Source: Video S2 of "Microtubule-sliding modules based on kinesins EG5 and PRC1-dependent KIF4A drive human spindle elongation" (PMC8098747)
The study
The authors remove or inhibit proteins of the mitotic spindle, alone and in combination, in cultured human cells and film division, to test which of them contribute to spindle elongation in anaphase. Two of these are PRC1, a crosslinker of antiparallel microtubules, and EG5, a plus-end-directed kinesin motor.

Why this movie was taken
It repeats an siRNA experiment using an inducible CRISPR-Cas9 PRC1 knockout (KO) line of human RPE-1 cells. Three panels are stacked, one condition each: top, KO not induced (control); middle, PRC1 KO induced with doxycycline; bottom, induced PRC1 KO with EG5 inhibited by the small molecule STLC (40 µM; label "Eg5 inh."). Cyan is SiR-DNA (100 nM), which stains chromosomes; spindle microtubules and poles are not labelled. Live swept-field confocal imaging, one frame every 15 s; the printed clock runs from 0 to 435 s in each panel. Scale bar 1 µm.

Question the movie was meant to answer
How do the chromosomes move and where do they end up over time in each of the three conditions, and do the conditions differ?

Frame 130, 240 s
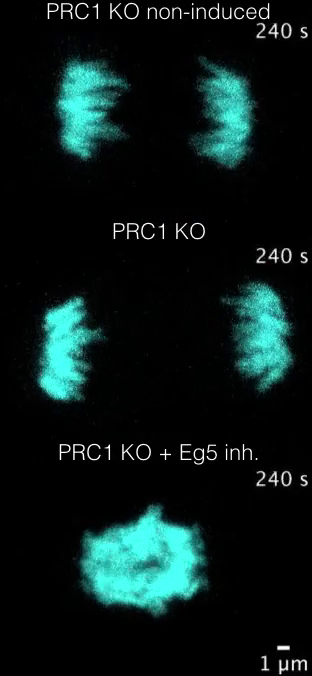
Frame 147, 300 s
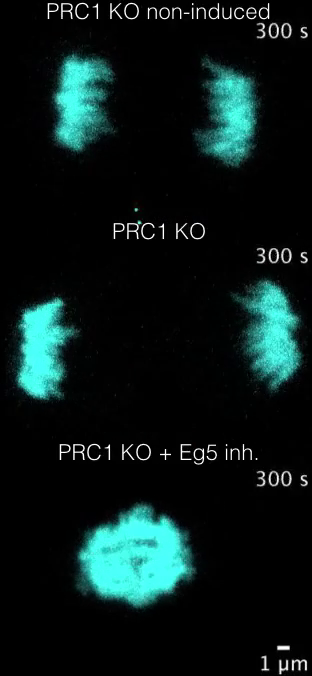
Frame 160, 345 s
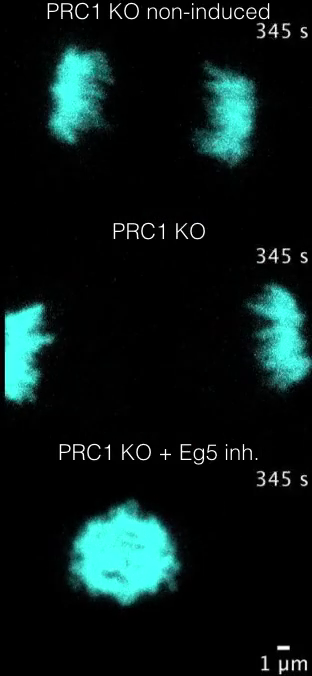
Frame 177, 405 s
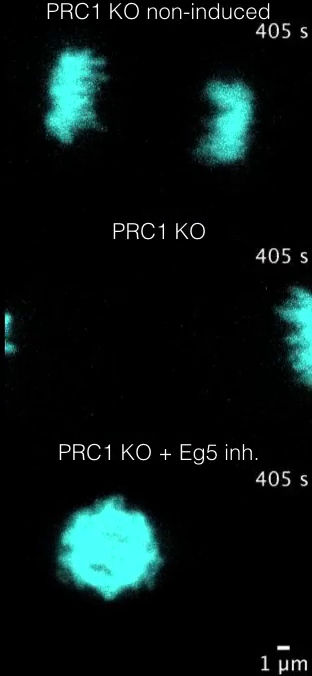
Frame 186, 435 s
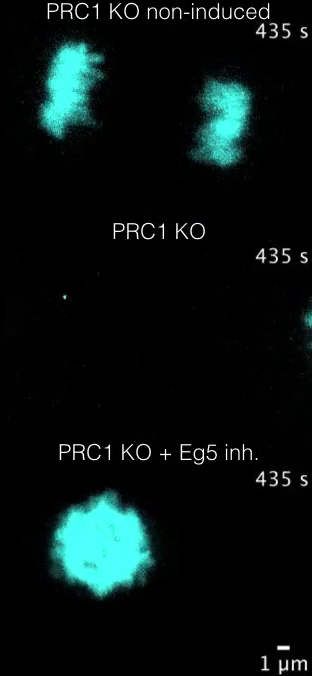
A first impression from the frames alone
Sister masses speed up late in anaphase instead of slowing to a plateau. Seen: after 300 s the masses move in opposite directions, so this is not drift. The inner gap widens from about 16 µm (345 s) to 21 µm (405 s) to at least 24 µm (435 s). The mass still in view also speeds up by itself, covering about 2 µm in the last 30 s against about 2.3 µm in the 60 s before. The control is flat near 17 µm over the same period. Known: anaphase B normally slows as antiparallel overlaps shorten. Inference: a steady sliding motor that has lost its brake would give prolonged or constant speed, whereas speeding up suggests a resisting link fails or a second force takes over. Candidates are run-out or rupture of the last overlaps followed by cortical dynein pulling, or daughter halves crawling or rounding apart, perhaps with failed furrow ingression. The background does not explain a second phase.

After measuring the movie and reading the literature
Chromosomes speed up late in one PRC1-less cell
In the one filmed human cell lacking the microtubule linker PRC1, the two chromosome sets slow down and then, from about five minutes, move apart faster again; the paper's supplement shows a similar late rise in about 3 of 11 such cells, and the cause has not been tested.

What cannot be said comes first. No test of cause could be run: this film shows DNA only, so pole separation, midzone rupture, cortical pulling and cell lengthening are all unmeasured in this cell.

What is seen: in control cells the chromosome sets separate and stop. In the single PRC1-knockout cell of this movie (1 of 1) they slow, then speed up again. Tracking the texture of each mass gives 3.4 µm/min at 180-240 s, 2.6 at 240-300 s, then 3.4, 4.6 and 6.6 by 390-420 s; the control (1 of 1) moves at 0.1-0.35 µm/min from 240 s. The masses move in opposite directions, steps match the clock and the in-plane angle is stable. Against a simple picture, the left mass stops gaining speed after about 368 s, the right mass is noisy, both are cropped late, and the cell had already reached 4.6 µm/min early on. Only the last few steps exceed every earlier speed.

How general is it? No other movie viewed follows such a cell long enough. Figure S2L plots 11 knockout traces: by eye about 3 steepen clearly at the end, at least one flattens, and the mean is nearly straight to 390 s, where it ends. Controls plateau. The movie's cell, at about 28 µm, is at the top of the range. So late acceleration belongs to a minority; continued separation is the common phenotype, which the paper names hyper-segregation without mentioning acceleration in the passages read.

The best explanation, inferred, is loss of a tether: without PRC1 the late midzone is disorganised and the half-spindles can be carried apart. Human and worm work supports that mechanics. But every knockout cell lacks the tether and most traces do not clearly accelerate, so a further, variable force is needed. The preprint also saw elongation slow slightly, not quicken, when PRC1-depleted spindles were pulled. Cell lengthening is the strongest candidate: one knockout cell in Figure 2C becomes a furrowed dumb-bell whose length grows roughly with chromosome separation (by eye). That would remove the need for a new spindle force. Cortical dynein remains possible.

The nearest opened papers are the worm study PMC4557309 and, in human cells, PMC10620760. What is left as new is only the timed slow-then-fast curve in one human cell. Pamula 2019 could not be opened and may already hold it. The deciding experiment is a wide-field film of many knockout cells with poles and membrane labelled, asking whether chromosome-to-cortex distance stays constant during the late phase.

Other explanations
(1) Cell elongation or daughters moving apart carries the masses passively. For: in 1 KO cell in Fig 2C, by eye, mass separation grows about 14 to 27 µm and cell length about 24 to at least 33 µm between 4 and 8 min, masses staying near the polar cortex. In 1 brightfield control the gap between daughters widens from about 345 s. Against: control chromosomes do not separate then, so something must also differ in the KO. About 45% as main late drive; the first reader named this as a result that would refute a spindle-based second phase, and it is not excluded. The same Fig 2C cell furrows deeply, so failed furrowing is not required.
(2) Steady sliding by an unbraked motor such as EG5. For: the S2L mean and most traces are near straight. Against: this cell slows then more than doubles its speed. 20% for the late phase here; it may suit the majority of KO cells better.
(3) Tilt levelling into the image plane. In-plane angle is stable; an 11 µm gain on 17 µm needs a large starting tilt (inference; z not measurable in a projection). 5%.
(4) Drift, time-step or edge artefact: opposite motion, uniform steps, edges and matched texture agree. 3%.
(5) Extreme example: the cell reaches about 28 µm, at the top of the S2L range. Likely true and compatible with any of the above.

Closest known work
Nearest opened besides the source: PMC4557309, C. elegans, mid-anaphase acceleration of pole separation with midzone rupture linked to SPD-1/PRC1; differs in organism and in measuring poles. In human cells, PMC10620760 (opened): hypersegregation when PRC1 cannot recruit motors, half-spindles described as disconnected and pulled apart; no late speed curve in the passages read.
PMC8098747 (source, opened): same cells, hyper-segregation, S2L traces.
PMC13081819 (preprint, opened): PRC1 needed to transmit pulling force; no spontaneous late acceleration in the passages read.
PMC5192431 (review, opened): midzone as brake; slow-then-fast anaphase B in Ustilago; cutting the worm midzone sends poles to the cortex.
Pamula 2019, PMC6683753: not available; cited for hypersegregation, and could already show a late rise.
Left as new: only the timed slow-then-fast speed curve in one human PRC1 KO cell.

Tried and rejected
Edge thresholding in the control panel merged with title text, so its gap columns are unusable; block matching used instead. Drift, skipped steps, repeated frames and in-plane rotation were checked and do not produce the effect. S2L could not be digitised because the sandbox holds only movie frames; counts are by eye from a crowded low-resolution plot. Pamula 2019 not found by title and not openable. A search for telophase daughter movement gave no direct match. 'All PRC1-less cells accelerate' was dropped: S2L contradicts it.

